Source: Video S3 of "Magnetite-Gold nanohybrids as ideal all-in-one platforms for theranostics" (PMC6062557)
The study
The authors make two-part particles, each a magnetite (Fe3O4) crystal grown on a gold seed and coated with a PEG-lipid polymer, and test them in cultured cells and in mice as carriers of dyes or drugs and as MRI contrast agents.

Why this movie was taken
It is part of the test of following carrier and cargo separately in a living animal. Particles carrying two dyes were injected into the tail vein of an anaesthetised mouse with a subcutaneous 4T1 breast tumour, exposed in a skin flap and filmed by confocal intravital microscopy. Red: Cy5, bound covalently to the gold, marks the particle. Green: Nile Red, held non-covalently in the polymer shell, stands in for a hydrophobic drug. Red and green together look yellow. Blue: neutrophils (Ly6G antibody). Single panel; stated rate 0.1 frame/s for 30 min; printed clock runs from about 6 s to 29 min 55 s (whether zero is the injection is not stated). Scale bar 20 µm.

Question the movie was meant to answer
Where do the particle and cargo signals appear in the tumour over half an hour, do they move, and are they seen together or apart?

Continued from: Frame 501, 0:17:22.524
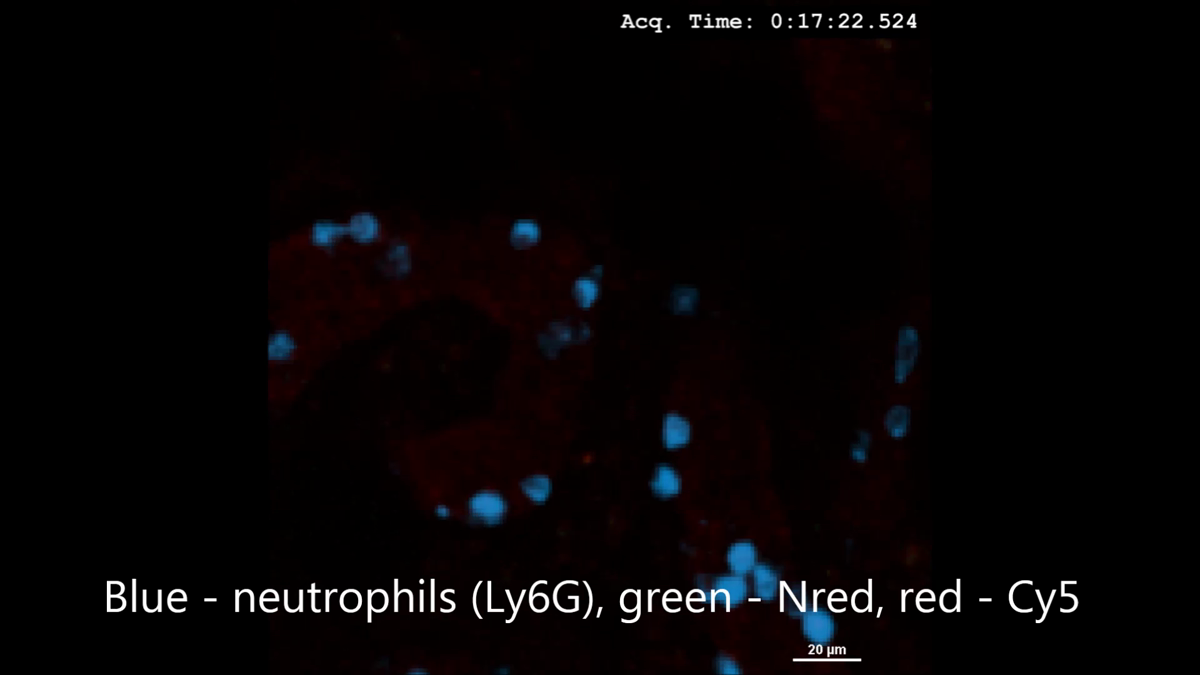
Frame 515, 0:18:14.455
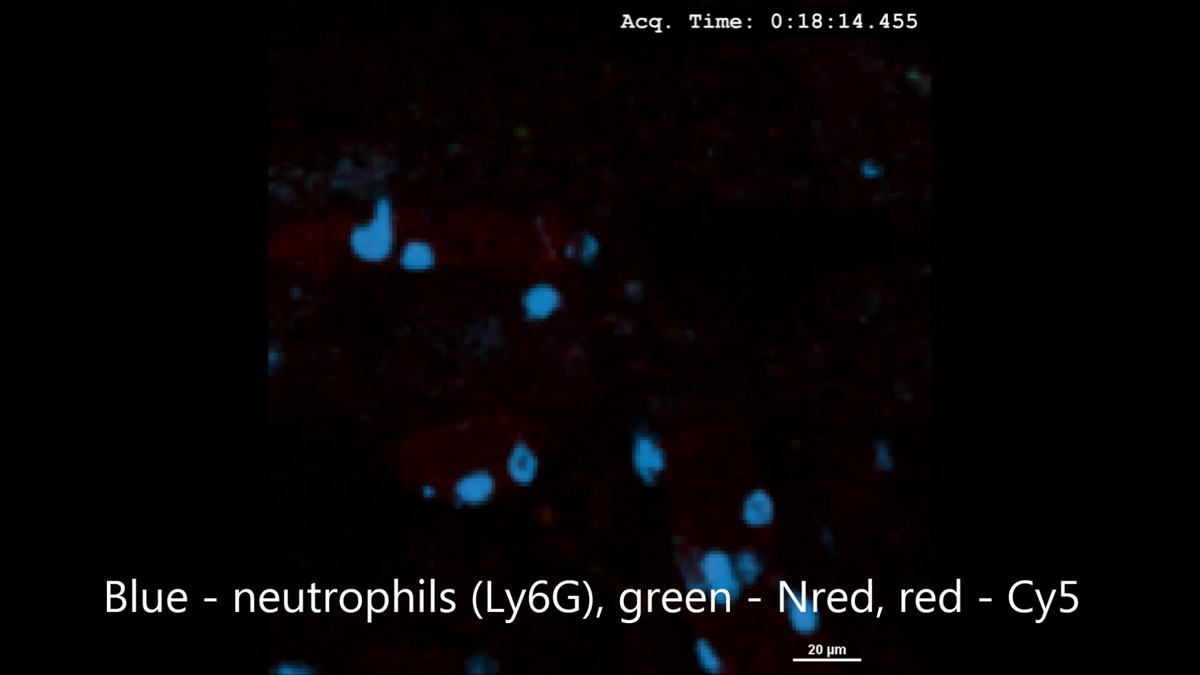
Neutrophils are moving along the tumour endothelium as well as stopping on it. In the curved vessel, what looks like one faint cell advances about 20 µm toward the bend between 17:22 and 18:05. At roughly 0.5 µm/s, this is faster than usual crawling and suggests slow rolling. The outer-bend cell, held in place until 17:52, then apparently travels about 25 µm down the outer wall by 18:05, near 2 µm/s, leaving its old site to a Ly6G-positive speck. Release followed by rolling would explain this, although exchange with a faint neighbour cannot be excluded between views. In the second vessel, a probable single cell moves about 7 µm in 4 s, while newcomers beside the long-held anchor build a row of four by 18:05.

Cy5-only specks at 17:30 are gone 4 s later, again favouring passage in blood.

At 18:14 the tissue shifts and a different depth probably comes into focus: the curved lumen narrows, hazy Ly6G material borders it, and scattered Nile Red specks appear. These changes, and loss of the interstitial speck from view, therefore cannot be read as cargo release or clearance. A cell at the anchor's shifted position suggests that it still holds.

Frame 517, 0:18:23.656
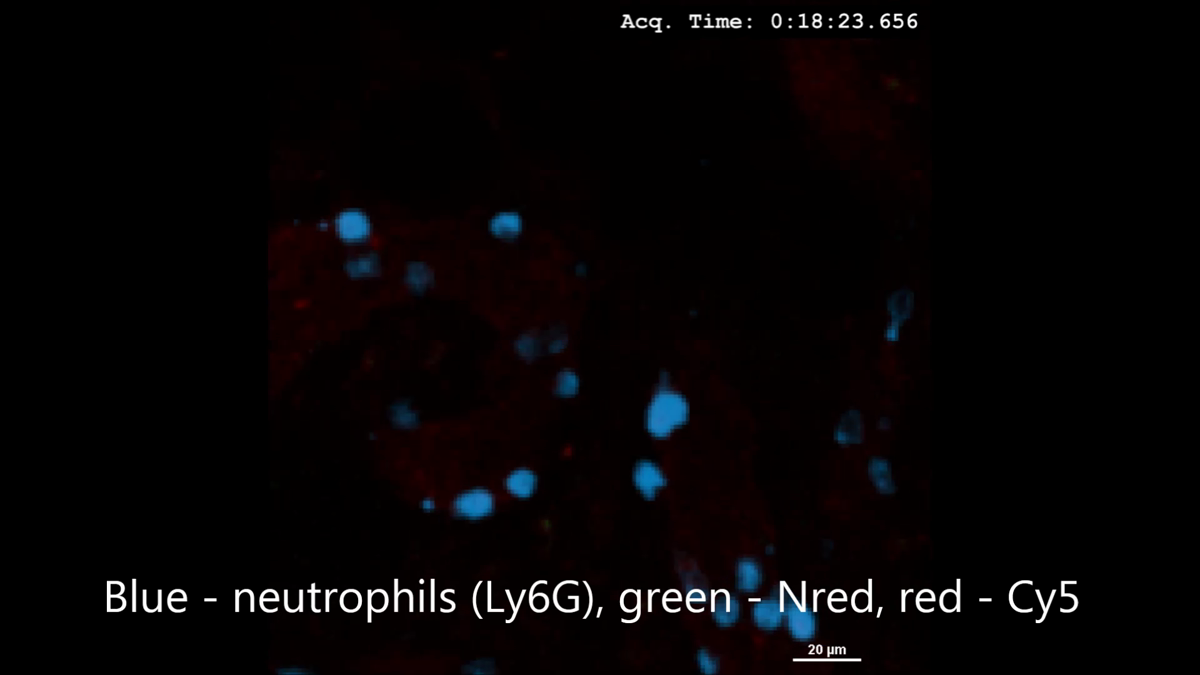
Neutrophils at the vessel wall hold on while the tumour moves around them. The curved lumen, apparently narrowed at 18:14, is broad again nine seconds later and bends around a dark, Cy5-poor island of tissue. The hazy Ly6G material and most scattered Nile Red specks have gone. So rapid a reversal supports a brief change of depth, probably from breathing or muscle movement, rather than vessel constriction or cargo release.

The lower-end pair and its Ly6G-positive dot shift together by about 5 µm with the tissue, as adherent cells should. The probable anchor also remains, and a larger cell with a thin tail lies near it; it could be newly caught or newly in focus. Several dim neutrophils in the curved lumen are probably passing or above or below the plane.

Carrier stays lumenal. A Cy5 speck between the vessels may be the retained one returning to view, though the shift makes its identity uncertain. A faint dual-dye spot beside the lower-end pair persists, but outside those cells.

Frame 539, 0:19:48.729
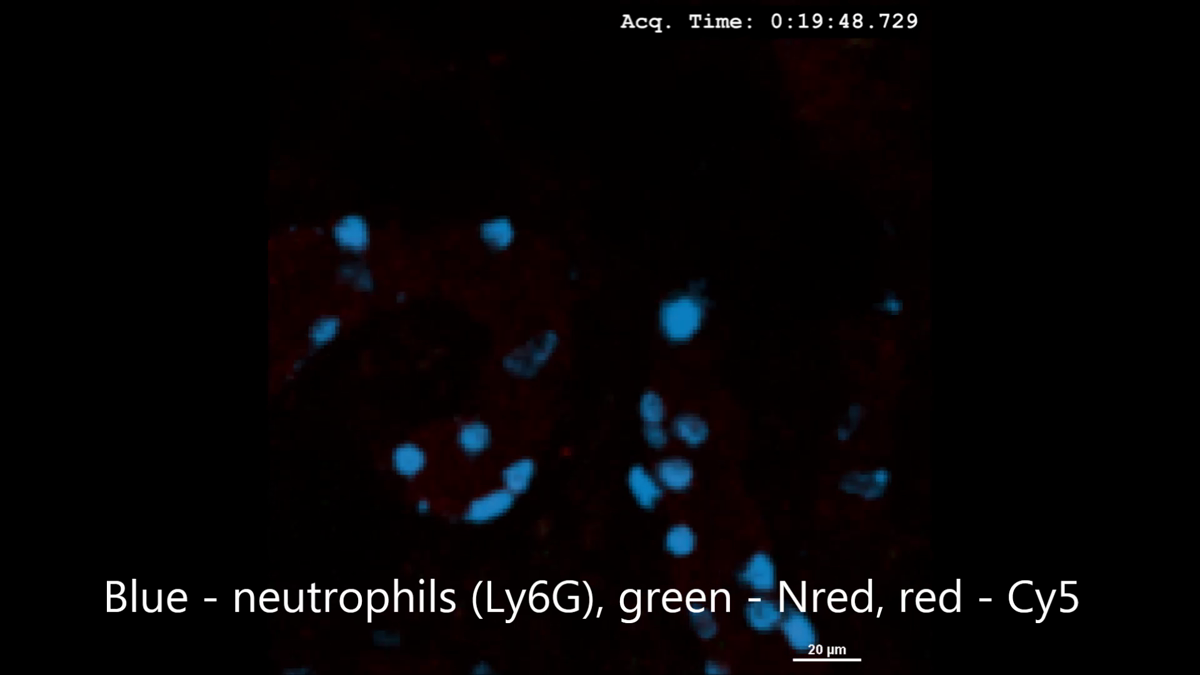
The tumour endothelium is catching neutrophils faster than it loses them over this interval, although the captures differ in strength. Around the second vessel's anchor, passing cells take turns: partners differ from view to view, none touches it at 19:31, and one is back by 19:48. Just beyond, a two-lobed pair and a neighbour keep their places from about 19:10, which suggests that firm arrest can follow within tens of seconds. They may hold each other as well as the wall.

In the curved vessel a round cell lodges near the lower end by 19:10 and keeps its place until 19:39. By 19:48 that site is empty and two round cells lie about 10 µm to either side of it, so the lodged cell was probably released after half a minute. The flattened cell there lengthens along the wall until it meets its partner, as spreading or crawling would produce. No neutrophil is seen leaving the vessels.

A strong Cy5 spot touches a faint, persistent neutrophil at 19:10 and is gone by 19:23, so uptake is unsupported. The interstitial speck holds its place, with both dyes at 19:31, strengthening its identity as the retained one. Lumenal carrier is faint but confined.

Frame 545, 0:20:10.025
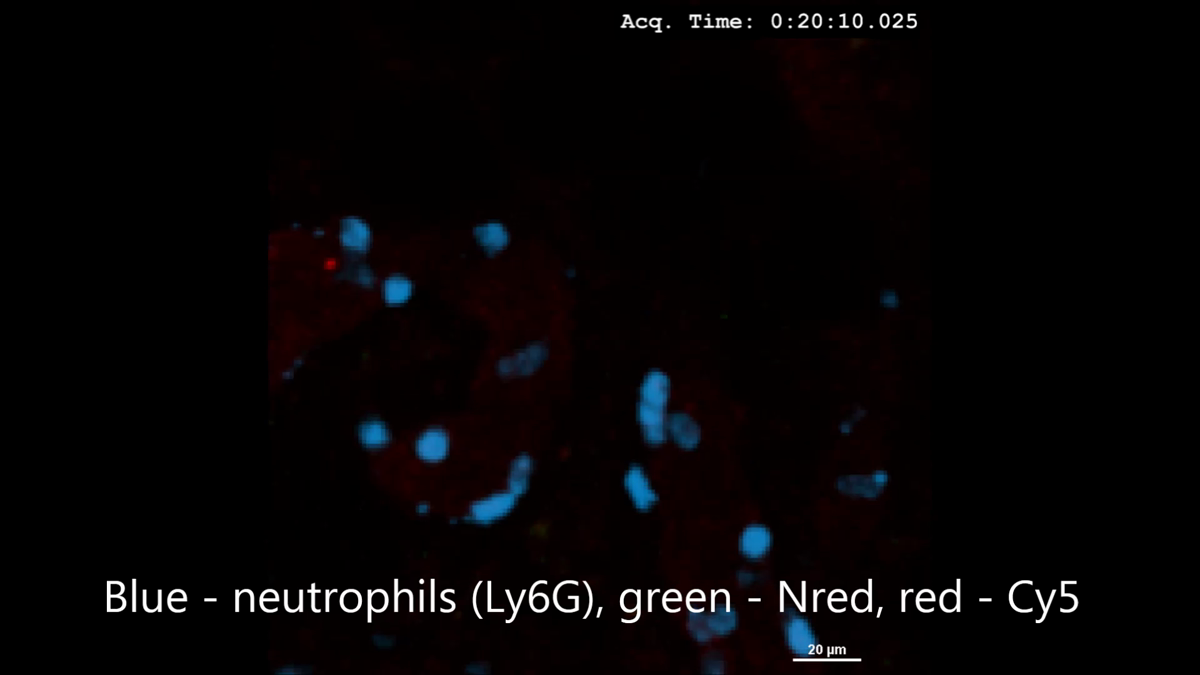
Loosely held neutrophils now roll along the endothelium while the firmly held ones stay put. In the curved vessel two round cells move about 12 µm away from the adherent lower-end pair in 21 s. They go quickly at first, almost pause around 20:01, then move again. This stop-and-go pace of roughly 0.6 µm/s fits bonds forming and breaking under slow flow, though replacement by similar cells is possible. If one of them is the cell that lodged near the lower end until 19:39, its hold was only a tether.

In the second vessel the capture surplus reverses: the large upper cell has gone by 20:01, and the anchor's partner and the cell beyond it by 20:10. The anchor remains. A third lobe joins the two-lobed pair by 20:01 and packs against it, suggesting that arrested neutrophils help hold newcomers.

A compact dual-dye spot at the curved lumen's edge at 19:53 is gone by 20:01, so carrier and cargo can still travel together. A Cy5-only spot at 20:10 lies near, but outside, a neutrophil. The interstitial speck persists faintly.

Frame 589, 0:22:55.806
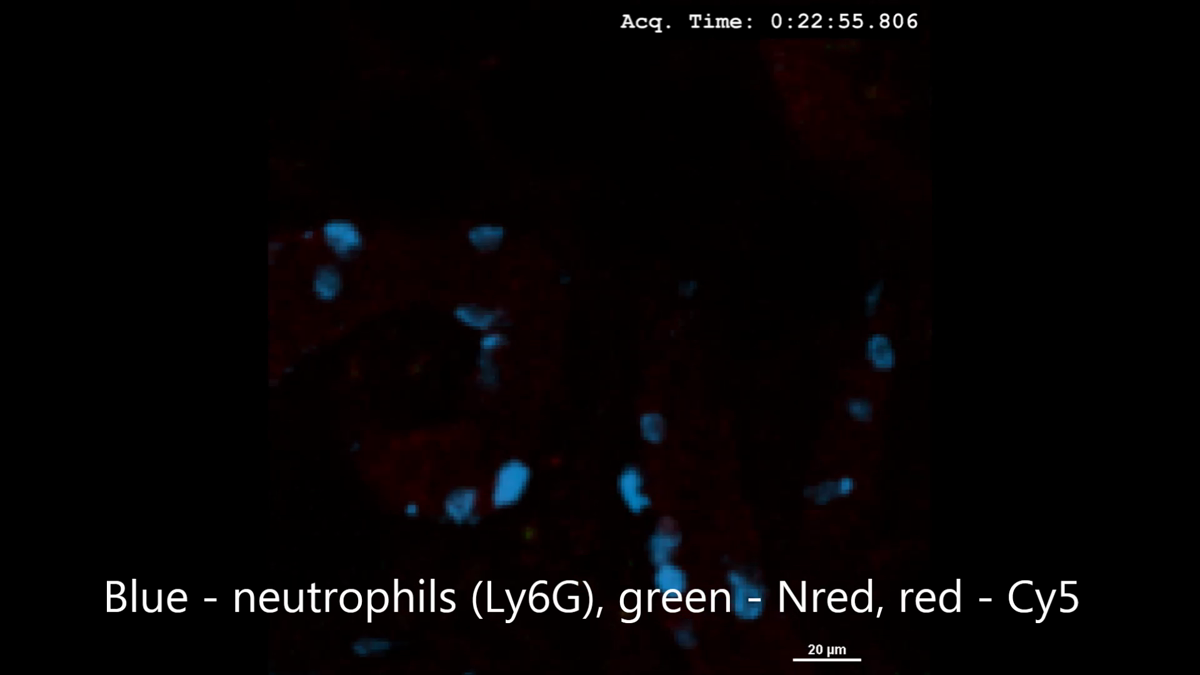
The tumour endothelium releases a neutrophil cluster piecemeal while the second vessel's anchor keeps its hold. The multi-lobed cluster beyond the anchor loses a lobe by 20:39, splits into smaller parts by 21:55 and is one dim cell by 22:55, so I overstated both its firm arrest and its power to hold newcomers.

In the curved vessel, the flattened lower-end cell draws up against its partner, leaving one compact body by 22:25; rear retraction and overlap are likely, though one cell may have left. A newcomer sits at the vacated stretch from 21:09. Another, faintly present at the inner bend from 20:47, elongates by 21:55 as a spreading cell would. Slow tissue drift has meanwhile brought a third narrow channel with faint Cy5 fully into view, probably a small vessel, with neutrophils along it; dim cells were already visible there, so not all are new arrivals.

Lumenal carrier is faint but confined; Cy5 spots at 21:09 and 21:38 are transient and show no evident Nile Red. Outside the lumens, a mainly Cy5 speck and another with both dyes recur about 23 µm apart. Neither site stood out before the particles arrived, and the second has strengthened while the lumens dimmed, which fits gradual retention. Slow refocusing onto autofluorescent material remains possible, so their differing ratios are hard to read. A Cy5 tint on one neutrophil near the anchor at 22:55 is faint.

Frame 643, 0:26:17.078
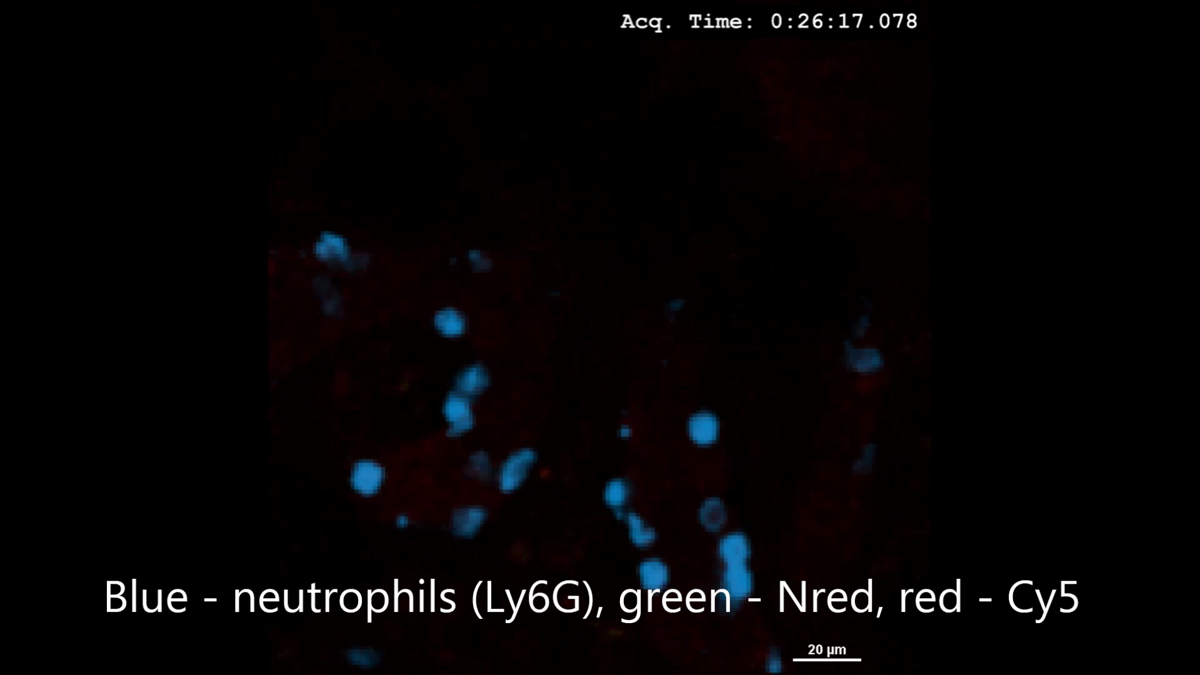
The tumour endothelium keeps neutrophils in a row along the curved vessel's inner bend while traffic in the second vessel stays brisk. The inner-bend group is present throughout, changing shape and lobe number but remaining against the tissue island, as adherent cells spreading or crawling would. Another neutrophil settles near the lower end from 25:10 and becomes round and bright.

In the second vessel the anchor still holds. Ly6G-positive dots above and just below it stay as larger cells come and go, probably stuck membrane or tethers. Large cells stop at the upstream end at 25:10, 25:40 and 26:08, with the site empty between, so these are separate visitors. The last may be the cell about 30 µm along the lumen at 26:17; near 4 µm/s, that suits rolling rather than crawling, though replacement is possible. A bright pair now occupies the opposite wall.

Carrier remains faint and lumenal. A Cy5-only spot touches a lower-end neutrophil at 23:04 and is gone by 23:12, and others at 24:21, 24:25, 25:32 and 26:04 are equally brief. The Cy5 tint beside the anchor's neighbour weakens by 23:25 and is gone by 24:03, so uptake remains unproven. The mainly Cy5 interstitial speck shows both dyes at 23:25, so the two specks' dye ratios, near the detection limit, cannot measure cargo loss.

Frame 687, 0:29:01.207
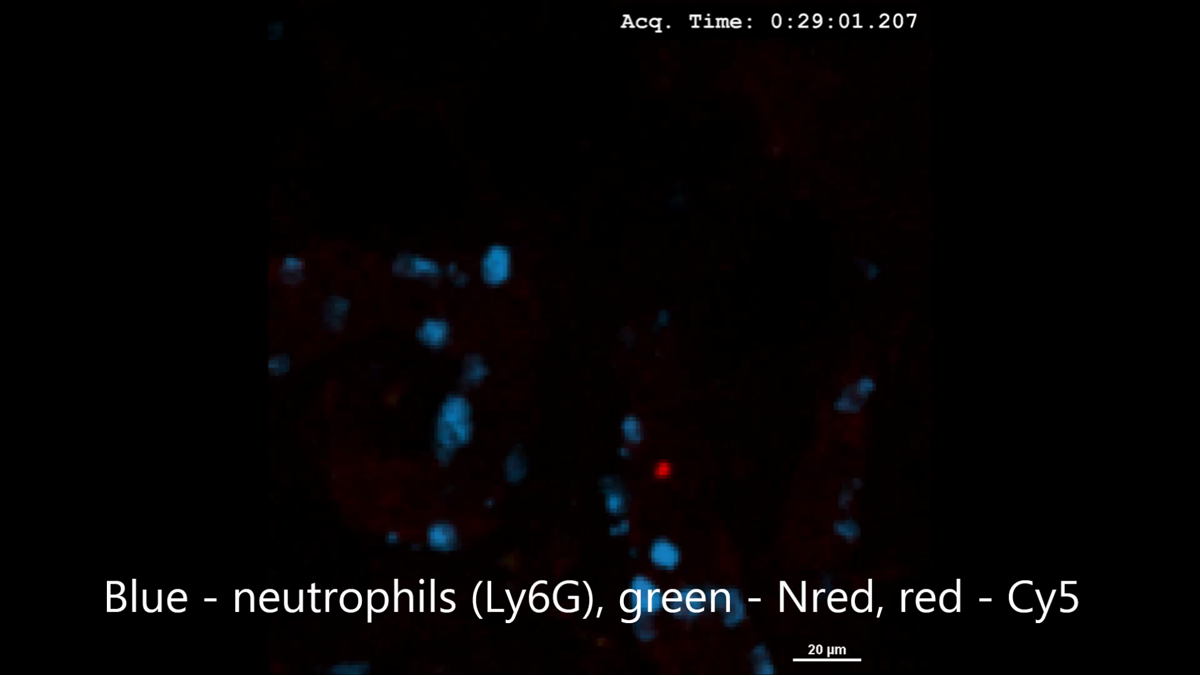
The tumour endothelium is still exchanging neutrophils late in the recording, while a few keep their hold. In the second vessel the anchor remains, with the Ly6G-positive dot above it. It looks about half as large by 27:02, then partly recovers and puts out a short side protrusion at 28:09, so it is either changing shape or partly out of focus. The cell just below it has left by 27:15, and small Ly6G-positive pieces stay; one lay there before that cell came, so they are not simply its remains. The pair on the opposite wall is gone by 26:37, and the round cell near the curved vessel's lower end fades, brightens once more at 26:47 and is gone by 26:55, so neither had settled firmly. The inner-bend group persists but draws into a more compact body, then broadens. In the third channel, one neutrophil advances about 6 µm relative to the tissue over the last 80 s, as crawling would, and another disappears by 27:41, with a cell 14 µm farther along by 27:49.

Lumenal carrier is faint and confined. A strong Cy5 spot without evident Nile Red appears in the second vessel at 29:01, touching no neutrophil, probably a circulating cluster. Interstitial specks recur, now including a dual-dye one in the tissue island; retention or autofluorescence both fit.

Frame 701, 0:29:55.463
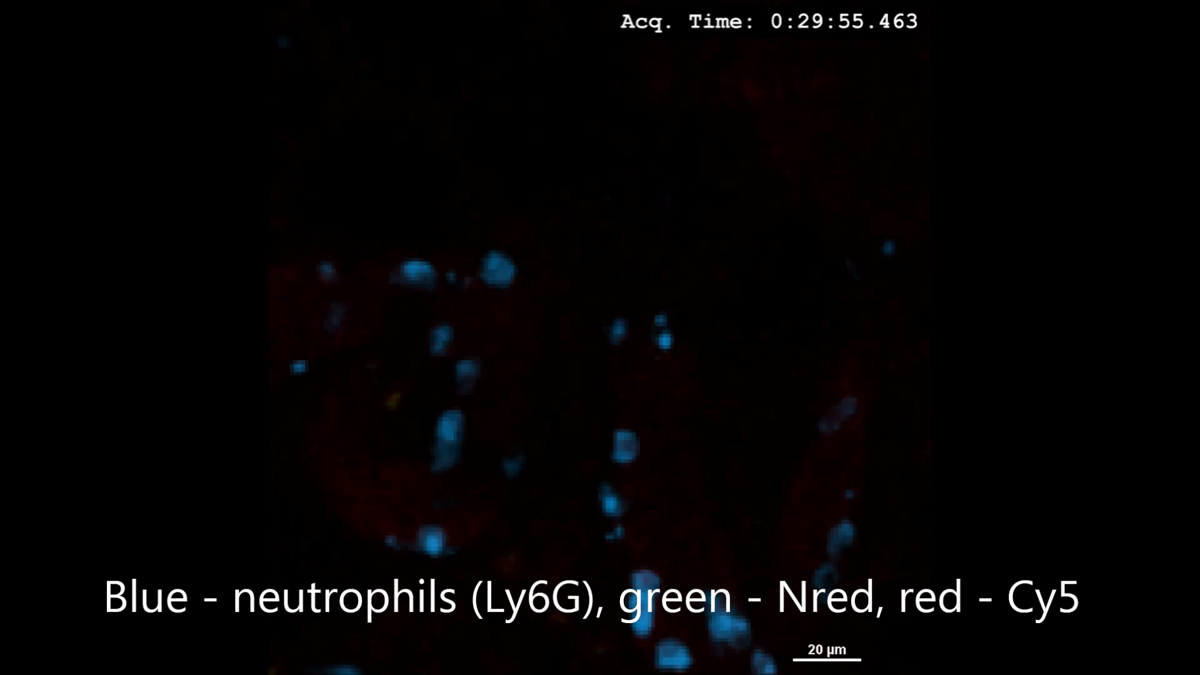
The tumour endothelium ends the recording as it has behaved for most of it: a few neutrophils hold firmly while others stop briefly. In the second vessel the anchor and the Ly6G-positive pieces below it stay. A pair upstream at 29:09 is gone by 29:26. What may be one later cell moves about 14 µm toward the anchor in 8 s, then only 3–4 µm in the next 8 s, as a rolling cell slowing beside an arrested one would; replacement is possible. The inner-bend body rounds up, then narrows, without leaving its wall.

The strong Cy5 spot is gone by 29:09, favouring transport in blood. The dual-dye speck in the tissue island recurs at its site through 29:55, so it is probably fixed there, whether retained particles or autofluorescence.

Lumenal Cy5 remains faint but confined. Over half an hour, then, carrier and cargo often passed together as brief intravascular spots, without visible bulk leakage or convincing neutrophil loading; weak Nile Red leaves cargo loss unresolved.

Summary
Tumour blood vessels carry the particles in plasma while their endothelium captures and releases neutrophils. Cy5 was absent from the lumens until 1:21. After a brief tissue shift at 1:29 it was filling a curved vessel and, more faintly, a second one by 1:37, peaked near 3:00 and ended at about a third of that. An area at one corner, bright before arrival and therefore probably autofluorescent, faded by about half, so bleaching or focus explains much of the decline and clearance perhaps the rest. Lumenal edges stayed sharp to 29:55. Compact spots, some with both dyes and some with Cy5 alone, were common in the lumens during the first ten minutes and scarce in the last ten; most had left their site by the next view, as blood-borne clusters or carrying cells would.

Neutrophils lay mainly along the vessel walls. One second-vessel cell, the anchor, probably held from about 8:00 to the end, while neighbours tethered, rolled or left within seconds to minutes. Others changed shape or crawled, but none was seen entering tissue. Another brief tissue shift at 18:14 reversed by 18:23. From about 5:40 a fixed Cy5 speck, and later others, strengthened slowly outside the lumens.

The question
The movie answers this partly. Carrier appears mainly inside vessels: compare 0:05, before filling, with 1:45, 3:37 and 8:17. Tissue between the vessels did not brighten generally, whereas in the paper's Video S2 such extravasation is plain. Carrier moves with blood, as brief spots show, though some were slowed: one lay between two neutrophils at 7:10 and 7:14, and another touched the outer-bend neutrophil at 7:46.

Carrier and cargo occur together in compact spots at 1:37, 1:45, between 4:05 and 5:26, at 7:38, 8:54, 10:34, 12:02, 12:41 and 19:53. Cy5 also appears alone throughout, including 2:13, 20:10 and 29:01. In the views examined, no strong lumenal spot carried Nile Red after 19:53, although bright Cy5 spots continued. Cargo loss, Nile Red bleaching or their small number could explain this. No diffuse Nile Red spread along a wall, as it does beside a lodged cluster in Video S4. Neutrophil Cy5 fell in step with the surrounding plasma, so no convincing loading is visible.

The tissue specks are the only possible sign of carrier outside vessels. The main one was near background before arrival and rose roughly eightfold in contrast by 17:00 while the lumens dimmed; retention fits, but slow refocusing onto autofluorescent tissue is not excluded. Drug release into tumour cells is not shown.

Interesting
First, neighbouring neutrophils on the same wall hold very differently, from the anchor to cells rolling at 0.5–2 µm/s, if the same cells were followed between views. Patchy endothelial adhesion molecules or differing activation could explain this; surgery or antibody labelling may contribute. I am confident of the variety, not its cause. Blocking selectins or integrins while imaging flow would test it.

Second, small Ly6G-positive dots stay fixed to the walls for many minutes while neutrophils settle beside them and leave. Two of them, at the curved vessel's lower end and outer bend, were there before the cells that later covered them, so those cells did not shed them. Specks along the wall at 14:29, where a flattened cell drew up, are better candidates for tethers or shed membrane. I am moderately sure the dots come from neutrophils; faster three-dimensional imaging with a membrane reporter would show when they form.

Third, compact spots far brighter than the surrounding plasma pass through the lumens and sometimes touch neutrophils. Particles may cluster in blood or ride on platelets or Ly6G-negative leukocytes, which would alter their delivery. In other work on 4T1 tumours, magnetite particles left vessels both by spontaneous leaks and on neutrophils [PMC10674452]; neither is seen here. I am fairly sure the spots travel in blood but unsure what carries them. Platelet and monocyte labels, with particle sizing in drawn blood and uninjected controls, would help.

